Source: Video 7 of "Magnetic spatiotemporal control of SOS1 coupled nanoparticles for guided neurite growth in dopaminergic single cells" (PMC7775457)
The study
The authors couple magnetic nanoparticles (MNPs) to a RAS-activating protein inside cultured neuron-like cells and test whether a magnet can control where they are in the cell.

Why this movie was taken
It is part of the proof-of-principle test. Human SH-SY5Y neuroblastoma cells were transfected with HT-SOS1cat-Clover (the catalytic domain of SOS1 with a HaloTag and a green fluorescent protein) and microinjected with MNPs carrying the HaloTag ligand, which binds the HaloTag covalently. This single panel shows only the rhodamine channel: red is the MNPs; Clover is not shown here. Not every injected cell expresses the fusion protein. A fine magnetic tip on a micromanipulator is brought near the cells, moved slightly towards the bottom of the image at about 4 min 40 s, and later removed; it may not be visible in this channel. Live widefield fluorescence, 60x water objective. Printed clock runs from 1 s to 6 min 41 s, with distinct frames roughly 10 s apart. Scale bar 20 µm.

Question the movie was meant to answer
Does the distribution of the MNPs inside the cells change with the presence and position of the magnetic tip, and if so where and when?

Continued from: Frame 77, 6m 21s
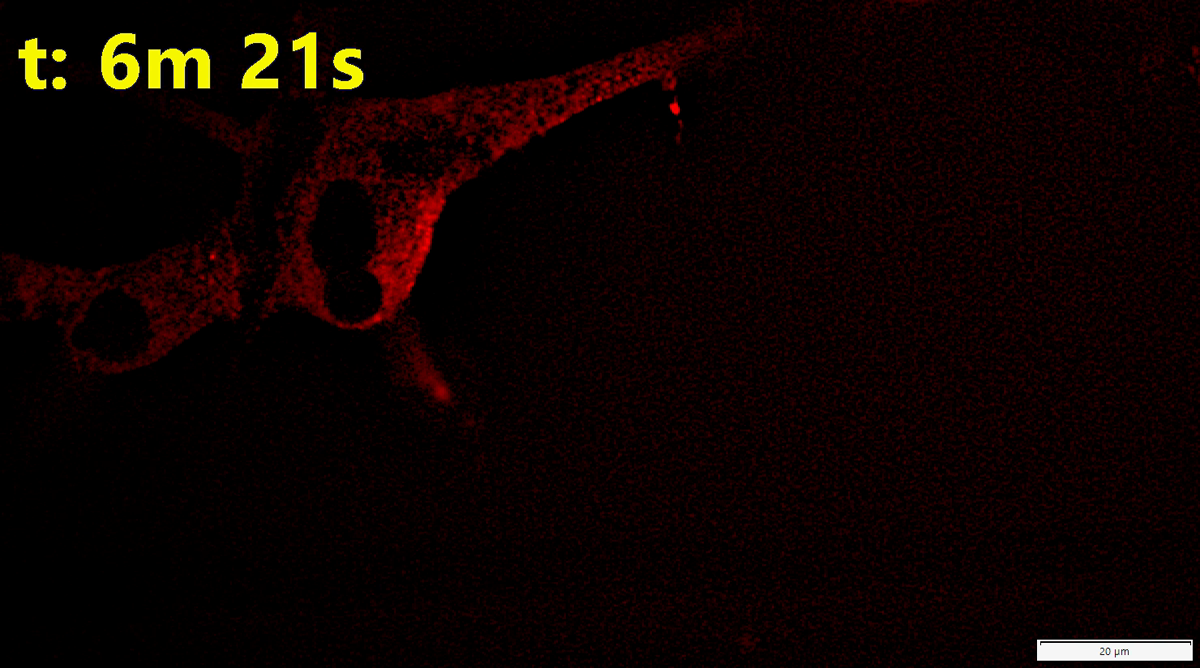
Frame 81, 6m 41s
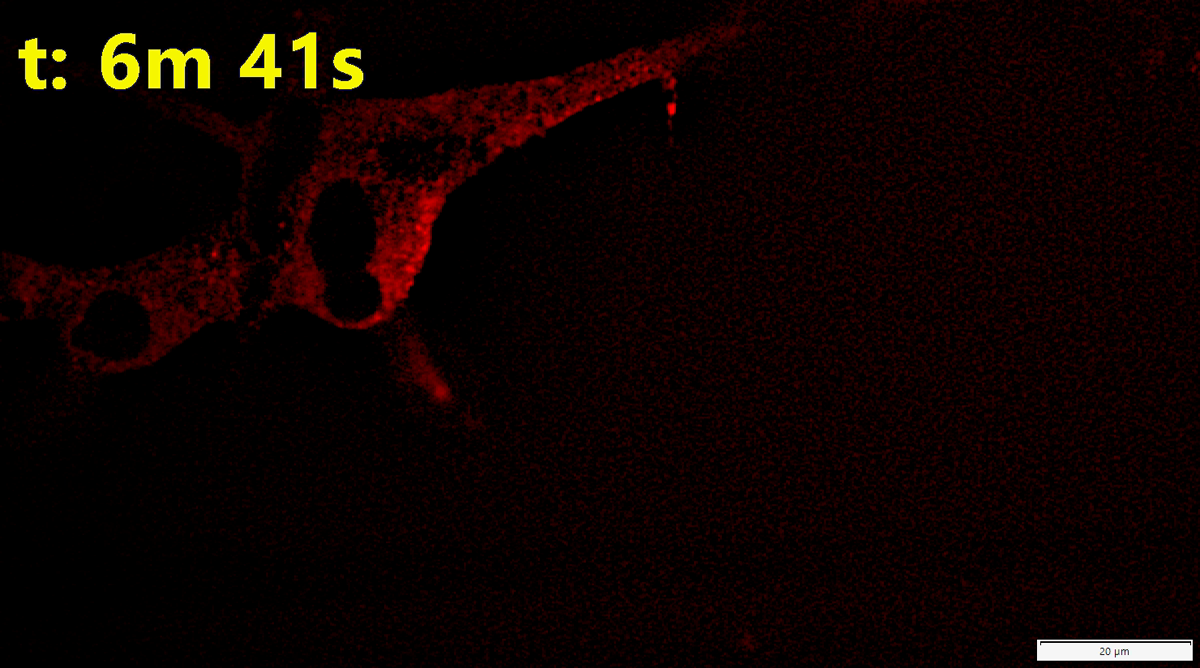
The MNPs redistribute only slowly now, and over these 20 s the system changes little. In the larger cell the flank remains the brightest region, but its signal fills a broad, granular band between the outer membrane and the voids instead of a tight rim. This weakens the cortical trapping I offered at 6 min 21 s and also argues against most of these particles being tethered at the membrane, for example through SOS1cat binding RAS. The long process, which has little Clover, keeps a mild residual bias too, so a remainder does not require much SOS1cat. Slow diffusion through crowded cytoplasm or loose clustering fits better. Cell thickness explains little of it: the flank region is still about 1.5 times as bright as the opposite corner, whereas at 1 s it was slightly dimmer.

The lower process keeps its end spot. The side branch bead shifts by only about 0.5 µm, some of it shared with the whole process, so its recoil is probably almost complete. The smaller cell stays nearly uniform.

Overall, MNP position followed the tip's presence and direction and largely, though not fully, reversed after its removal. Whether SOS1cat or RAS activity moved with the particles cannot be judged from this channel.

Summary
The MNPs behave as a largely mobile cytoplasmic pool, pulled by a magnetic field gradient against diffusion and crowding, and stopped by the plasma membrane. At 1 s they fill two SH-SY5Y cell bodies and a long process, which may belong to a second, overlapping cell, fairly evenly except for nuclei or vacuoles. From 41-51 s, as the probable tip appears, they shift toward it. By 1 min 11 s they form a rim on the larger cell's tip-facing flank, which thickens until about 1 min 51 s, then nearly plateaus. The smaller cell's neighbour-facing line and a streak at another cell's tapering end grow too. After the tip swings toward the larger cell's lower end (3 min 1-11 s), the rim extends to that corner. MNPs then fill an existing thin process, collecting at its end by 4 min 31 s. When the tip swings back (4 min 41 s-5 min 21 s), the upper flank regains signal and the lower corner dims. The tip is gone by 5 min 31 s. The rim blurs mostly within 20 s, but recovery across the cell is incomplete by 6 min 41 s. The cell bodies move by about 1 µm at most.

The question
Yes: MNP distribution changes with the tip's presence and position. The larger cell shows both. The smaller cell's line rises from about 1.3 to over 2 times its cytoplasm and returns near its start, and the neighbouring streak rises about fivefold and vanishes after removal, so these cells answer for presence. The 1 s and 2 min 1 s frames show accumulation on the tip-facing flank; 3 min 41 s to 4 min 31 s show redirection to the lower corner and process; 5 min 21 s shows return toward the upper flank; 5 min 31 s to 6 min 41 s show partial relaxation. The visible tip's path does not match the described 4 min 40 s move. Focus shifts, tip shadow and cell thickness limit quantification. SOS1cat position is not shown in this channel, though the companion Clover recording brightens at the lower process's end spot with the MNPs. RAS activity remains untested here.

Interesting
1. The larger cell's flank stays about 1.5 times as bright as its opposite corner over a minute after removal, as a broad band rather than a rim; at 1 s it was slightly dimmer. The Clover-poor long process also keeps a mild residue, so strong SOS1cat expression is not needed. Particles may cluster under the pull or diffuse slowly through crowded cytoplasm. Fairly sure of the residue, moderately of the cause. Test: longer recovery, FRAP before and after pulling, and cells lacking the fusion.

2. The long process's side branch gradually fills with MNPs from about 1 min 41 s. Its signal reaches about 4 µm farther when the tip is nearest, and its bead moves out, then back about 4 µm after removal, while a thin strand still extends beyond it. Loaded MNPs may exert enough force to pull on a neurite branch, which relaxes viscoelastically; filling of a fine extension explains part of the apparent lengthening. Fairly sure of the movement, less of the cause. Test: membrane and actin labels, and a non-magnetic tip to control for fluid drag.

3. The lower process, already faintly visible in Clover at the start, fills within about a minute and still keeps an end spot at 6 min 41 s. Narrow processes may trap MNPs and bound SOS1cat, helping sustain local signalling. Moderately sure, since it is out of focus. Test: z-stacks and a RAS-GTP reporter.

